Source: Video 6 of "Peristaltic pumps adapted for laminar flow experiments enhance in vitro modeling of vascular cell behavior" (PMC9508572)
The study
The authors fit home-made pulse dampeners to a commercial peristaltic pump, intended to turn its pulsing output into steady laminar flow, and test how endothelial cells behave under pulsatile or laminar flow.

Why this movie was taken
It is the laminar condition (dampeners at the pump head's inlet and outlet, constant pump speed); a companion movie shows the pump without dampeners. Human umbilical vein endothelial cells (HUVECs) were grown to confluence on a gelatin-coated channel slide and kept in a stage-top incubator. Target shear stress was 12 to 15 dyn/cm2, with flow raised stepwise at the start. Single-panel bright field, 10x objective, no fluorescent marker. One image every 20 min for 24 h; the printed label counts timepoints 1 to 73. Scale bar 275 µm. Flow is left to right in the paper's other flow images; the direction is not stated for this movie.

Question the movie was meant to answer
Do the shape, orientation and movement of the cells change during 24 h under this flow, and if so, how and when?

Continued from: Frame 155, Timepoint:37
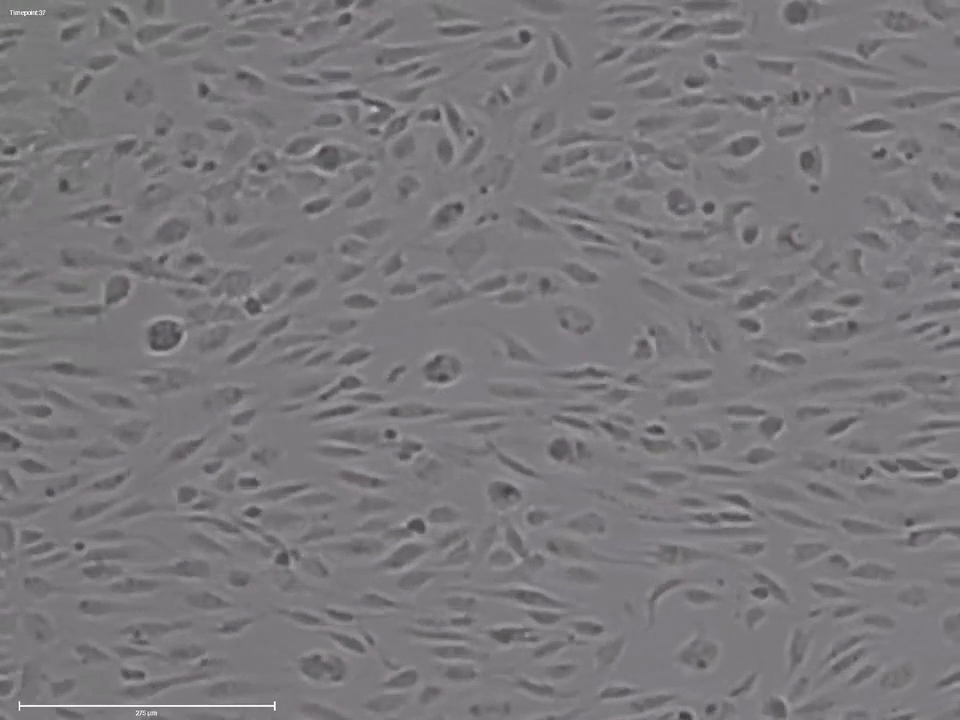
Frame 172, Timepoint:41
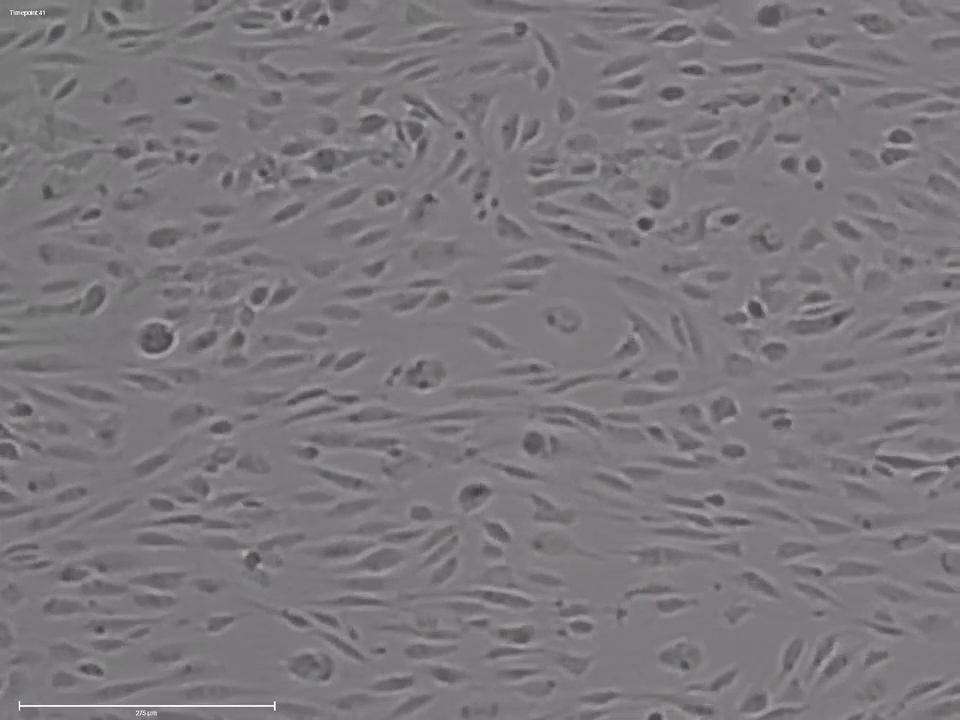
The HUVECs keep crawling left while shape follows unevenly. Over 80 minutes the large round cell near the centre advances about 19 µm and reaches the tiny dark cell ahead of it, which has hardly moved; the rounded front of the tapered cell and a dark round cell below the centre each cover about 30 µm.

The triangular cell at the gap's edge shows a whole crawling cycle: it stretches into a slender spindle, then shortens as its body moves about 30 µm, so this elongation was transient. Protrusion followed by RhoA-driven rear contraction is the probable sequence. At lower right an arched cell straightens along the direction of travel.

Alignment still meets exceptions. Right of the gap, a mottled cell or overlapping pair resolves into two thin, steep parallel spindles, and the lower-right fan stays oblique.

At upper right, a dark rounded cell that starts with a paler crescent beside it resolves into two round bodies side by side; division is possible, but an overlapping neighbour is at least as likely, since no clear mitotic rounding comes first. The gap stays open.

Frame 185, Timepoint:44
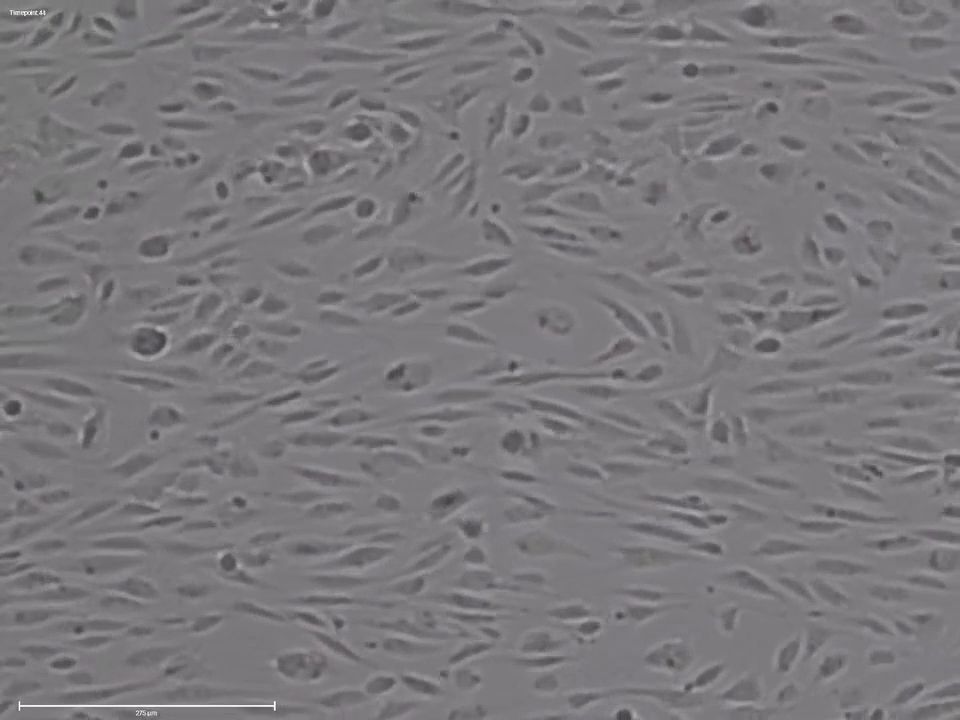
The HUVECs keep crawling left while crowding deflects some of them from the shared axis. In this hour the mottled round cell that once bounded the gap on its right, and now lies to its left, advances about 16 µm; a paler round cell inside the gap moves about 11 µm and the tapered cell about 21 µm. The mottled cell overtakes the stationary tiny dark cell, which now overlaps its leading edge; crawling over or under it is likelier than engulfment, though bright field cannot distinguish them.

Left of centre, a slender cell moves about 24 µm with a long, thin extension reaching toward lower left. This could be a leading protrusion, but a second, overlapping spindle is likelier, because a separate thin body lay there at the start of the hour.

Much of the middle lies along the travel axis, but right of the gap three compact neighbours converge and turn upright, suggesting that contact and traction can override alignment locally. The lower-right fan also stays oblique.

Of the two round bodies at upper right, one flattens and stays, while the other shrinks within 20 minutes and is then lost from view. It more probably detached or rounded off than became a spread daughter, so division is not supported. The gap remains open.

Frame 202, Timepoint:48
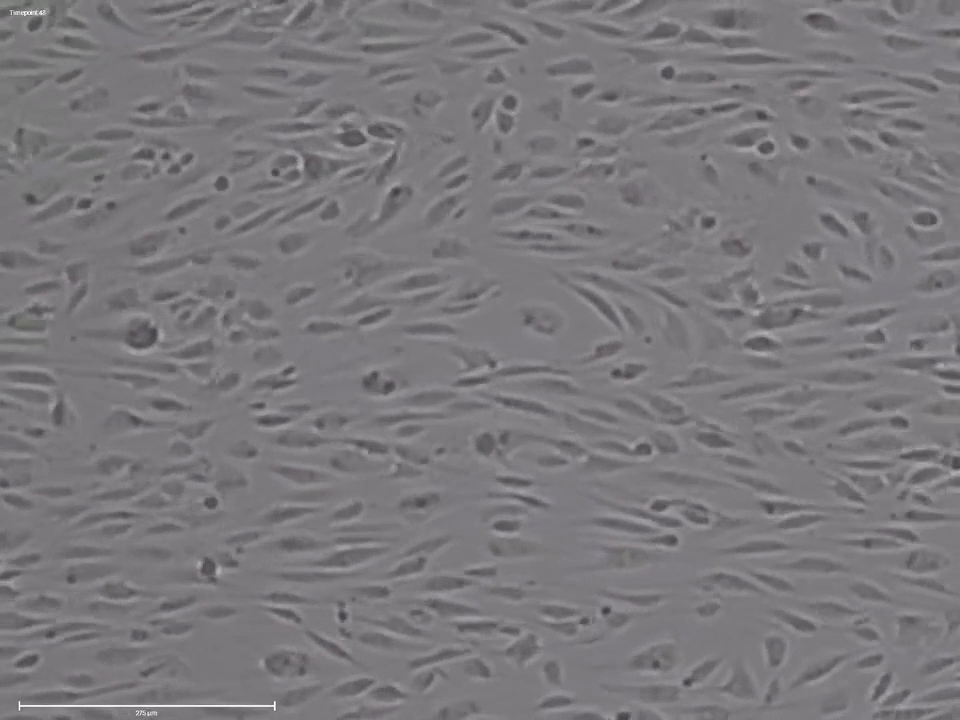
The HUVECs keep crawling left, and much of the layer now lies along that axis, yet polarity is still not universal. Over 80 minutes the round cell in the gap advances about 15 µm and a dark round cell below it, the rounded front of the tapered cell, about 30 µm. Between these cells and the lower stream, however, a small dark cell apparently moves right about 35 to 40 µm in steps while changing from round to oval, so it is probably crawling on its own cue or only loosely attached.

The upright trio right of the gap disperses and its cells flatten along the axis, so crowding overrode alignment only briefly. Spindles bordering the gap lengthen but curve around it, suggesting that the free edge also guides them.

Left of centre, the two overlapping spindles separate as they travel. The mottled round cell left of the gap becomes a lobed, dark cluster that travels about 20 to 25 µm; the formerly stationary tiny cell seems to go with it, making adhesion or engulfment more plausible than before.

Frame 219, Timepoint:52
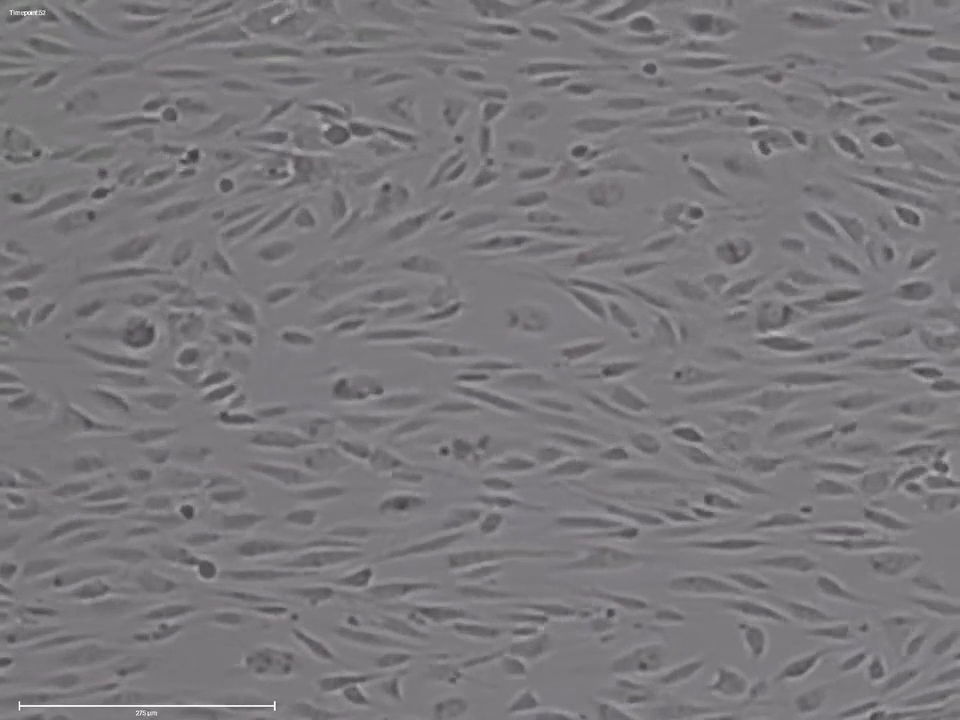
The HUVECs keep crawling left, and unequal speeds now crowd some cells together while opening space behind them. Left of centre, a compact pair travels steadily about 50 to 55 µm in 80 minutes and closes on a cluster beside a large, dark round cell that advances only about 4 µm. The arrivals bunch up and turn from shallow to steep, as in the earlier upright trio, so contact and compression probably override alignment locally. Behind them a smooth area widens, because the lobed cluster following covers only about 22 to 30 µm; bare gelatin is possible, but a thin lamella could look the same.

The lobed cluster also draws out lengthwise, probably from slow rear release. The round cell in the original gap moves about 15 µm, and that gap stays open. The lower middle remains well aligned, although an upright spindle forms above centre. Below the gap, the dark, rounded front of the tapered cell becomes ragged and lobed as it closes on a small dark body ahead of it; overlap of the two is the likelier reading, though apoptotic blebbing cannot be excluded.

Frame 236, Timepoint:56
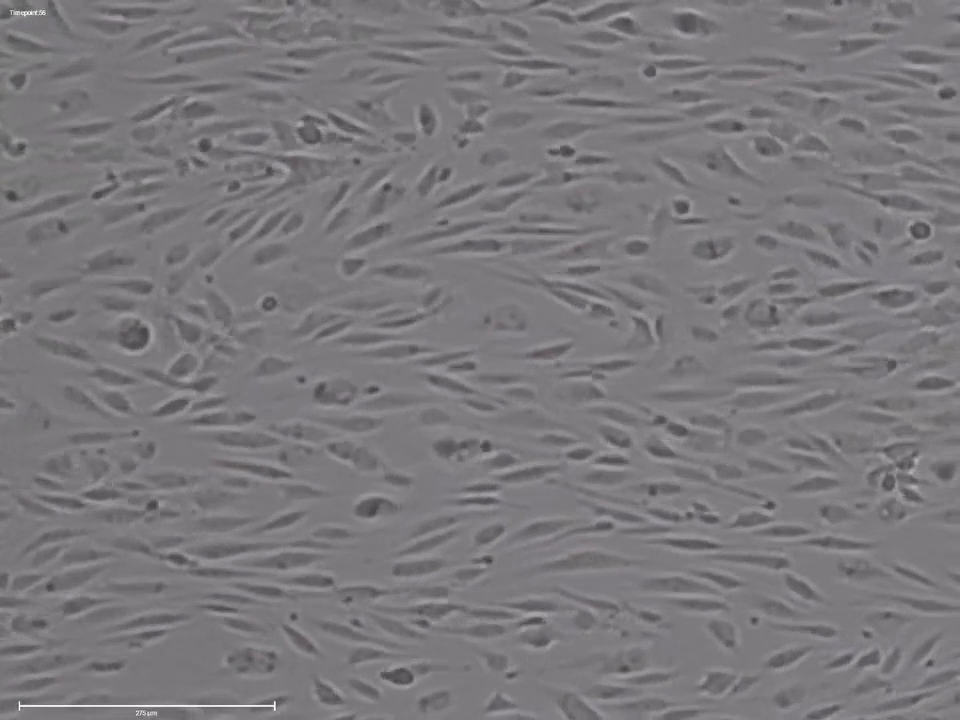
The HUVECs keep crawling left, and where crowding had turned them steep, most now slip back toward the shared axis. In 80 minutes the bunch beside the large dark round cell at left loosens: several of its cells swing to shallow angles and pass below that cell, which advances only about 5 µm. Once compression eases, polarity and actin bundles probably restore the flow-related axis. The round cell in the original gap covers about 25 µm, faster than before, while the lobed cluster covers about 20 µm.

Near the right edge the same jam forms anew: a refractile cluster travels roughly 40 µm into a nearly stationary pale cell and splays into a rosette. Above it, a compact dark cell lengthens beside a slender pale neighbour, so that the two lie parallel; both were there from the start, so this is reshaping and not division. Another neighbour rounds up and shifts slightly right, from either mitosis or weakened adhesion.

Above centre, an oblique fan persists. The ragged cell has not fragmented, so apoptosis remains unproven.

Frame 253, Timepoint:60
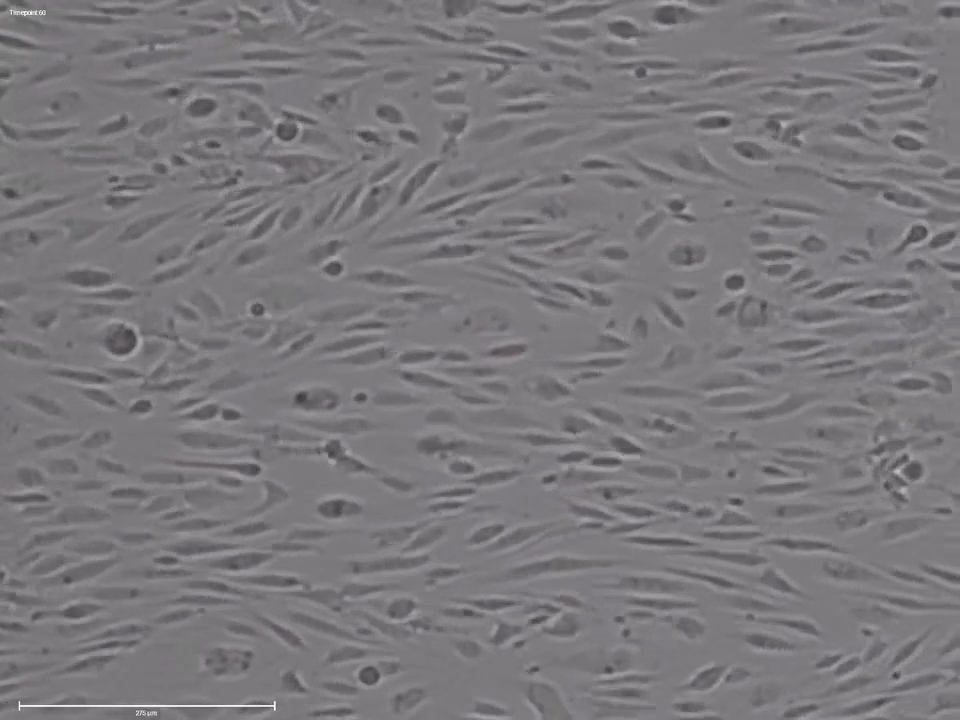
The HUVECs keep crawling left and most of the layer stays aligned, so polarity and shape largely agree at about 20 h. In these 80 minutes the round cell in the gap advances about 20 µm and the dark oval cell below the lobed cluster about 40 µm, but the large round cell at left only about 13 µm. Above centre-left, an upright oval cell swings toward the shared axis while travelling about 40 µm.

Below the smooth area at left, a slender cell extends its thin left process faster than its rear follows, its body bunching behind, so this elongation leads migration. Beside it another cell takes a crescent shape behind a pale zone, possibly a broad lamella. Nearby, a two-lobed cell contracts into a dark body with thin processes, probably through actomyosin tension.

The rosette near the right edge stays jammed as a round cell moves into it. The rounded cell above becomes teardrop-shaped in the last 20 minutes, sending out a process toward lower left, so it is probably respreading to crawl. A similar cell beside it arrives from the right edge of the field and is not its daughter. The oblique fan persists.

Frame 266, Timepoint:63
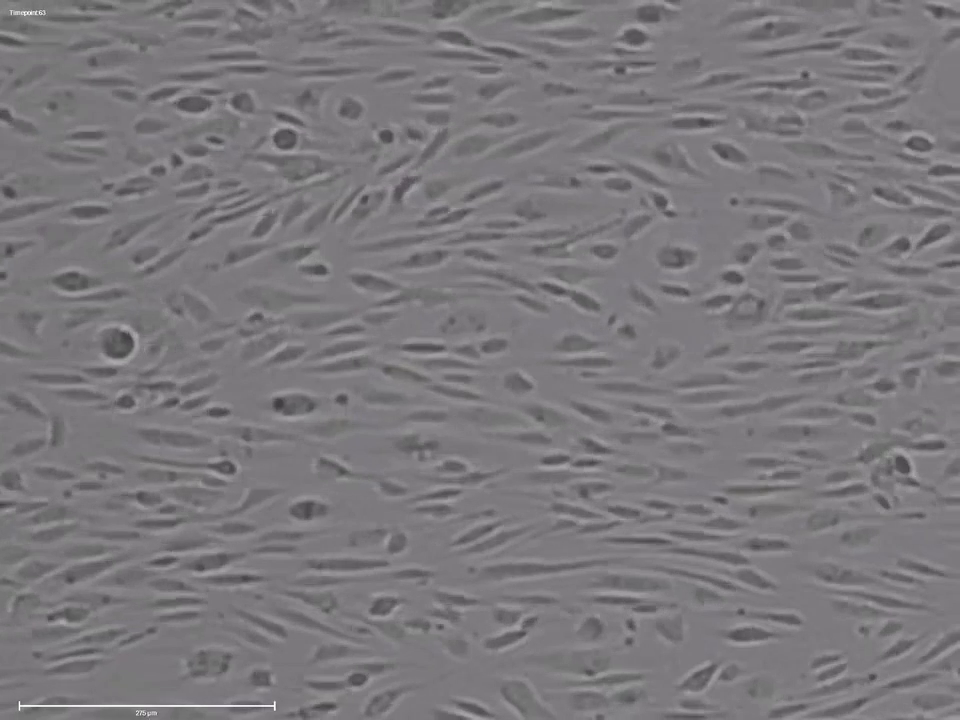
The HUVECs keep crawling left with the layer mostly aligned, so the remaining shape changes are local events within an established axis. In this hour the dark oval cell below the lobed cluster advances about 32 µm, the cluster about 23 µm and the round cell in the gap about 20 µm, but the large round cell at left only about 4 µm.

In the persistent oblique fan, one dark spindle shortens into a ragged, compact body while the knotted cell above straightens into a slender spindle. Contraction of the first and release of the second are probable, yet neither joins the flow-related axis.

At the left edge, a cell travels about 45 µm while becoming an upright crescent. A broad leading lamella or compression by neighbours could explain a cell lying across its own path.

The two-lobed cell loses its dark knot and flattens. The teardrop-shaped cell at upper right advances about 15 µm behind its process and loses its halo without dividing, so it has probably regained adhesion and resumed crawling. The rosette stays jammed.

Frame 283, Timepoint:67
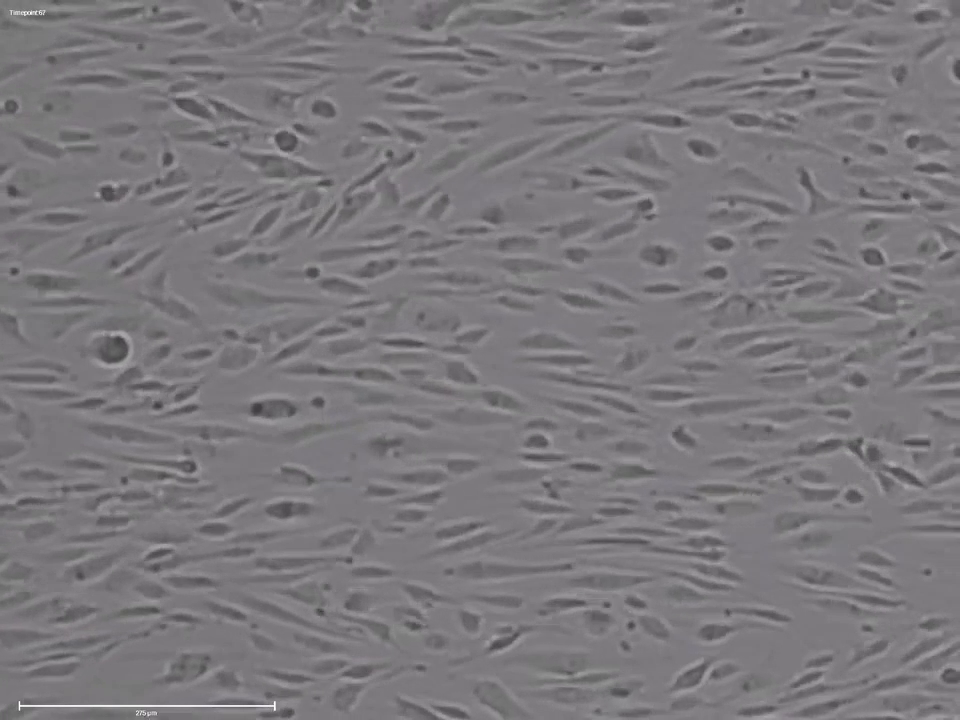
The HUVECs keep crawling left at much the same pace, and the layer stays aligned while local contractions and jams come and go. In 80 minutes the round cell in the gap, the lobed cluster and the dark oval cell below it each advance about 20 to 25 µm, but the large round cell at left only about 6 µm. A compact cell near the centre covers nearly 60 µm in even steps, so motility still differs widely within one polarised layer.

In the oblique fan, the ragged, contracted cell pales and spreads, which supports reversible contraction, while nearby thin spindles line up end to end and keep their slant. Below the fan, an oval cell rounds up almost in place as a neighbour closes on it; weakened adhesion or mitotic entry could explain this.

The rosette near the right edge draws out into branching dark arms as it shifts left, so the jam is probably loosening under traction. Above it, a cell becomes upright and three-pronged while travelling, perhaps through competing protrusions.

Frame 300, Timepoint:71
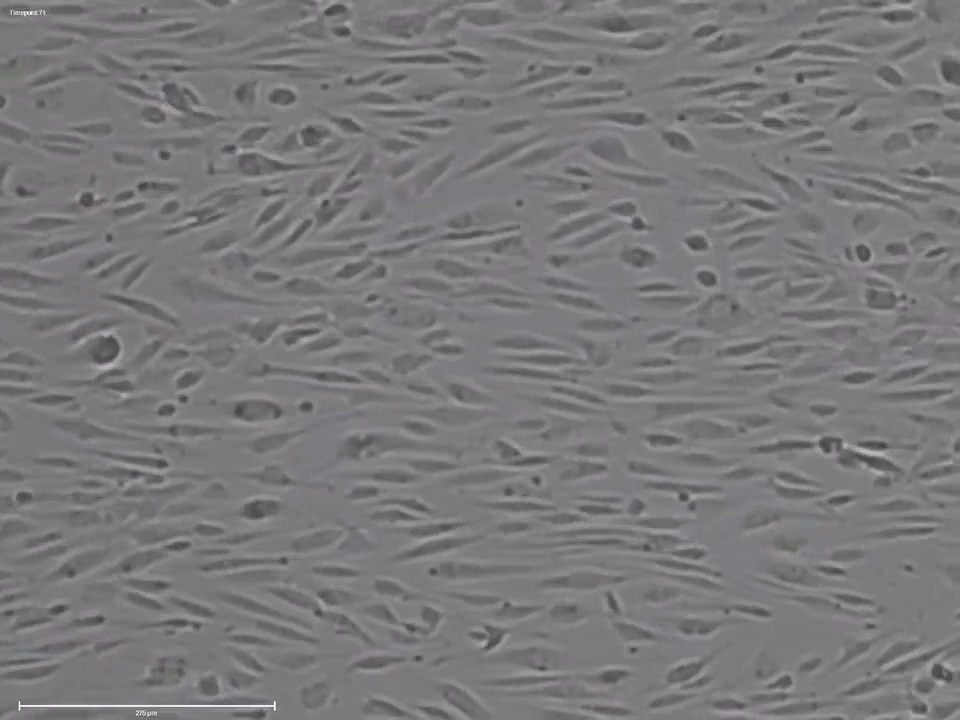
The HUVECs end the day (about 23 h) still crawling left in a mostly aligned layer, so the polarised state persists. In 80 minutes the dark oval cell advances about 28 µm, but the large round cell at left only about 8 µm.

Above the oblique fan, a big cell's body moves left about 23 µm while its rear stays behind and draws out into a long tail, probably through slow rear adhesion release. Beside it, a dark round cell goes the other way, about 27 µm right, then stops as it becomes broader and mottled. Weak attachment with drag downstream, then respreading, fits, but independent crawling is possible. Its rounded neighbour travels left, so this is not drift.

The rosette near the right edge flattens into shallow-angled cells, supporting the earlier idea that the jam was loosening. The three-pronged cell above becomes a slanting spindle, as if one protrusion had won. The fan keeps its slant, so alignment remains incomplete.

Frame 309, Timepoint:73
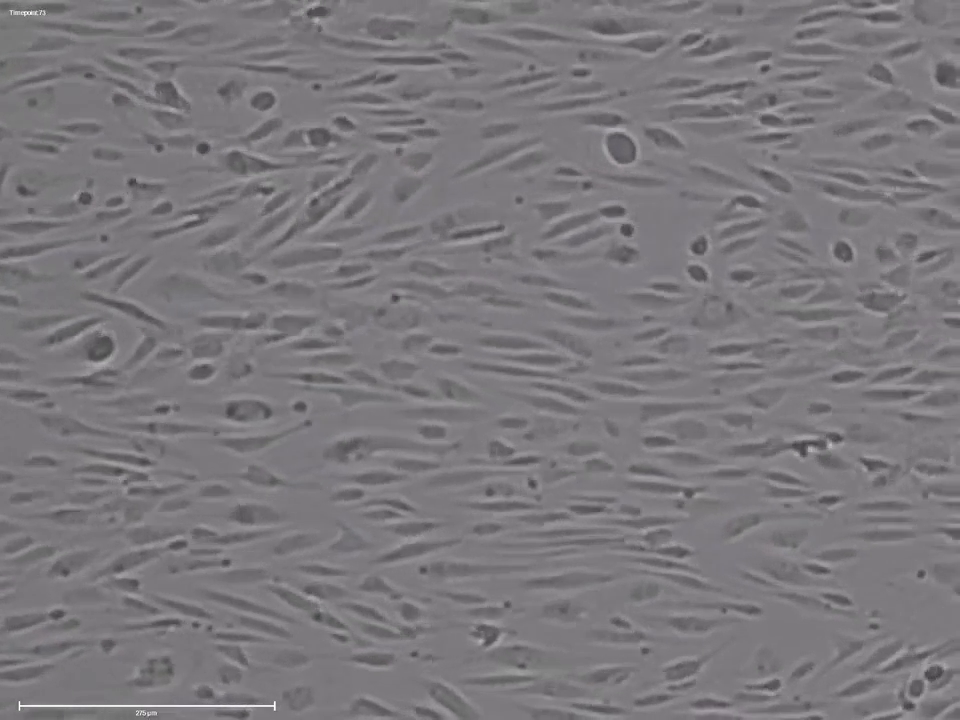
The HUVECs finish the 24 h still crawling left in a mostly aligned layer. In these 40 minutes the dark oval cell and the lobed cell above it advance about 10 µm and the large round cell at left about 5 µm. Above the oblique fan, the tailed cell covers about 16 µm, while the dark round cell beside it creeps a few micrometres right, so it had not fully stopped.

Adhesion still turns over. Right of the fan, a flat, pale teardrop cell darkens, then becomes a haloed oval; mitotic rounding or detachment could explain this. Below the fan, a ragged cell lengthens from about 45 to 65 µm along the shared axis, probably by respreading, although two overlapping cells could look similar. The fan itself stays oblique.

Overall, leftward migration became visible within the first hour and reached its full pace by about 5 to 6 h, while turning and lengthening continued for much of the day. Whether this is upstream remains unproven, and without a static control neither change can be assigned to flow alone.

